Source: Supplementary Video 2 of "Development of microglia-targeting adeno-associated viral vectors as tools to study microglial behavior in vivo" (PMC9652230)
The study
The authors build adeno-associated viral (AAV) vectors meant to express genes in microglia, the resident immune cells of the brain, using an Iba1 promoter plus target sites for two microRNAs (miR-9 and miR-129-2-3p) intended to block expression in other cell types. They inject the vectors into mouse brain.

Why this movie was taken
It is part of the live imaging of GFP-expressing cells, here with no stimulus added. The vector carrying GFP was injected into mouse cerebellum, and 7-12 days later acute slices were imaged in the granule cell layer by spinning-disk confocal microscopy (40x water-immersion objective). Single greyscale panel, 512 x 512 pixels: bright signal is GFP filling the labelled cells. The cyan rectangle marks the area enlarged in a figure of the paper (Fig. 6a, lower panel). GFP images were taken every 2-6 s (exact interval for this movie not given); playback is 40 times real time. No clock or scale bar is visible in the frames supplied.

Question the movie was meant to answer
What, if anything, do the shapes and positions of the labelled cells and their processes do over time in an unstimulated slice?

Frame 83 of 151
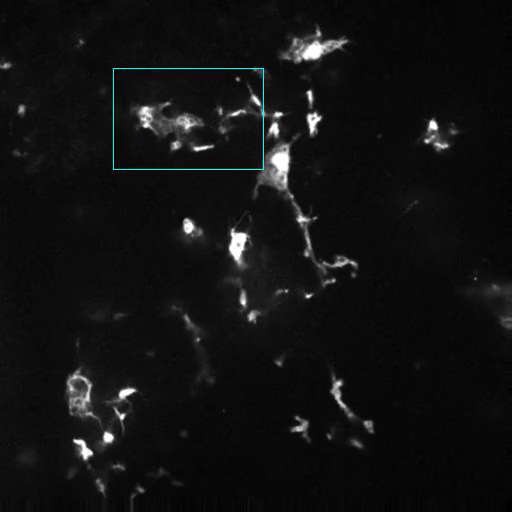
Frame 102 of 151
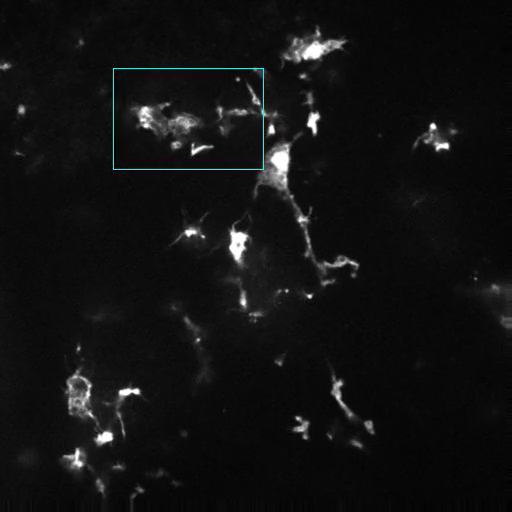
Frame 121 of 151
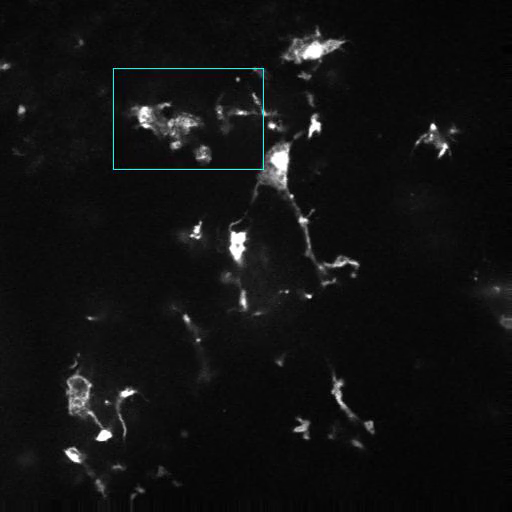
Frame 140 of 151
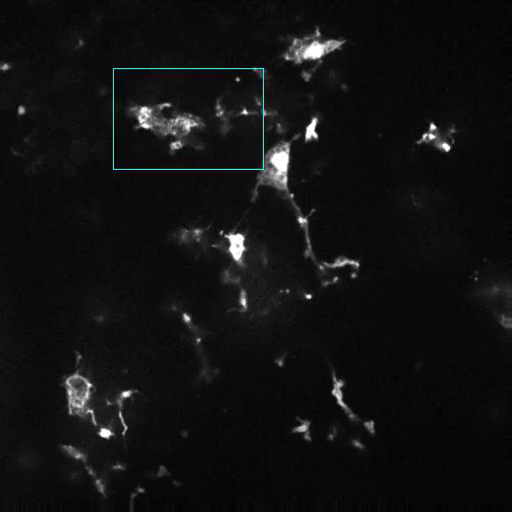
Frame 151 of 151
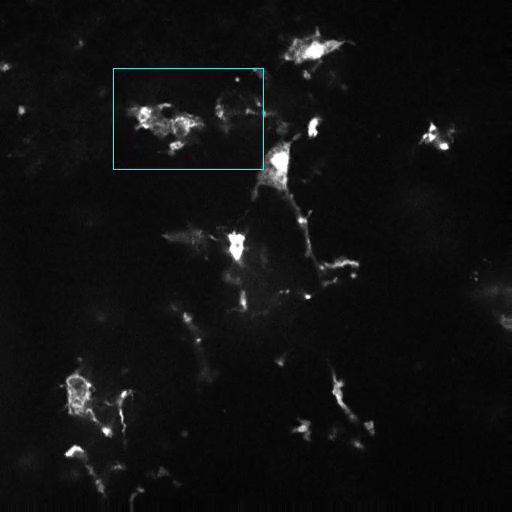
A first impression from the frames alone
Thin strand between two labelled bodies forms from a probe, straightens, thins and breaks into traces. Seen: filaments on top of the compact cell lengthen and form a narrow loop (about 73-103). From about 112-121 a bent strand appears to run continuously to the central cell's descending process. It straightens by 129-133, thins by 138 and is only traces by 151, while both bodies stay put. Established from other work: microglia can form thin intercellular connections such as tunnelling nanotubes. Inference: straightening before thinning fits a tether under tension, or one being reeled in. It may instead be a process of one cell, a simple touch, or a strand leaving focus. No cargo transfer is visible.

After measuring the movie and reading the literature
Fine filament and cell tip approach, then part
In one place in an unstimulated mouse cerebellar slice, a hair-like filament from one bright labelled body and the tip of a neighbouring labelled process came close enough for the gap between them to be faintly filled, then separated; real contact, pulling and transfer of material are all untested.

Not shown first: no available test establishes contact, two separate cells or membrane continuity. These need z-stacks, two colours and bleaching or photoactivation. The one pixel test bearing on contact is inconclusive.

Microglia constantly push out and withdraw fine processes. In this unstimulated slice, a compact bright body lies below a larger cell. The first reader saw a strand form between them, straighten, thin and break.

The strand is real, in 1 event. From about frame 72-82 a filament rises from the compact body to an apex that then stays nearly fixed. A second filament makes the apparent loop and is gone by about frame 127. Field drift is 0.3 px or less.

The join is weaker and later than reported. A gap remains at frames 112-118. Line contrast across it peaks at 6.9 at frame 127 and falls to 1.4 by 151; the null has SD 0.85 and 99th percentile 2.36, but a maximum of 14.6. Blurred tip plus apex leaves an excess of up to 3-5 grey levels; at frame 127 it is 3 or less once the tip is shifted by its full measured advance. The two ends come very close, perhaps touch.

The closing comes from above: the upper tip advances about 5 px and retreats, while the lower apex stays.

The tension idea is not supported. Median strand brightness falls from 58 to 24 between frames 118 and 133, while arc/chord rises from 1.09 to 1.23; the strand is straight only from about frame 136, as its lower hook merges with the body. Against me, the body's edge recedes about 5 px and the chord lengthens about 4 px, as mild stretching would give; but the apex does not follow and no recoil is seen. Two nearby structures hold their brightness, so general bleaching or focus change is unlikely, though a local depth change is not excluded.

The best account is ordinary surveillance: a filopodium-like protrusion and a process tip approach and part. Against its being routine, this filament outlasts most around it (40-66 frames against a median of 5).

No matching bridge is seen in 0 of 4 other movies, viewed but not measured. The paper reports only basal motility, and Fig. 6 omits this gap. Temporary connections between microglia, some in untreated cells, are known (PMC8527836). What would be new is only the two-sided approach, in a single event.

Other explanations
(1) Overlap in depth or focus change, no contact: 0.16 as the whole account. For: strand base dims to 33-38 between bulb and body at frames 127-133; excess in the gap is small; a faint loop at far right brightens 7 to 12, so local focus changes exist. Against: upper stem (55 to 52) and long thin process (22 to 22) hold steady over frames 105-149.
(2) Both bodies belong to one cell: 0.06. One colour and one plane cannot exclude it; no other link seen.
(3) Membrane-continuous tunnelling nanotube: 0.03. For: thin, about 10 um. Against: no cargo or GFP flow seen, link faint and brief; continuity untestable here.
(4) Tether under tension or reeled in: 0.02. For: body edge recedes and chord lengthens about 4 px. Against: apex does not follow, no recoil seen, dimming precedes straightening; the lower hook's bulb moves from y 223 to 226 and merges with the body at about frames 135-139, which removes the bend without pulling.
(5) Drift, bleaching, repeated frames or compression as cause of the strand: 0.01. Compression ringing does affect the faintest gap pixels.

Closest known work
Nearest, opened in passages: PMC8527836. Microglia form F-actin-dependent connections that carry alpha-synuclein; untreated microglia also form some; transfer was followed in slice cultures and living mice. Same: thin temporary link between presumed microglia. Differs: there cargo and donor/acceptor labels; here one colour, acute cerebellar slice, no cargo, no proof of two cells. Left as new: only the order seen in 1 event, a stationary filament apex approached by another process's tip.
PMC5783715, opened in passages: microglia continuously extend and retract fine processes. Same kind of motility; no strand between cells in passages read.
PMC10195781, abstract only: neuron-microglia nanotubes, noting microglia-microglia ones. PMC12002979, abstract only: co-culture protocol.
From memory, not found by search: Bernier 2019 on microglial filopodia, Stowell 2018 on cerebellar microglia; leads, not tests.

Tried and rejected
First reading script failed, redone. Best-path brightness cannot tell blur from bridge; supplemented with a placement null and tip-plus-apex superposition. The superposition used 2-3 px shifts against a measured advance of up to 5 px; at the larger shift most of the frame-127 excess disappears, so I withdrew the claim that blur is excluded. I also withdrew 'neither body moves' (base edge recedes about 5 px). The arc/chord trace depends on a 150-level edge and on the hook, so 1.23 at frame 133 is approximate. Another general change: the bright left net falls 218 to 180, mostly before frame 105, before the strand dims. Persistence map shows this filament is unusual in lifetime and does not count bridging events. Other movies looked at, not measured.

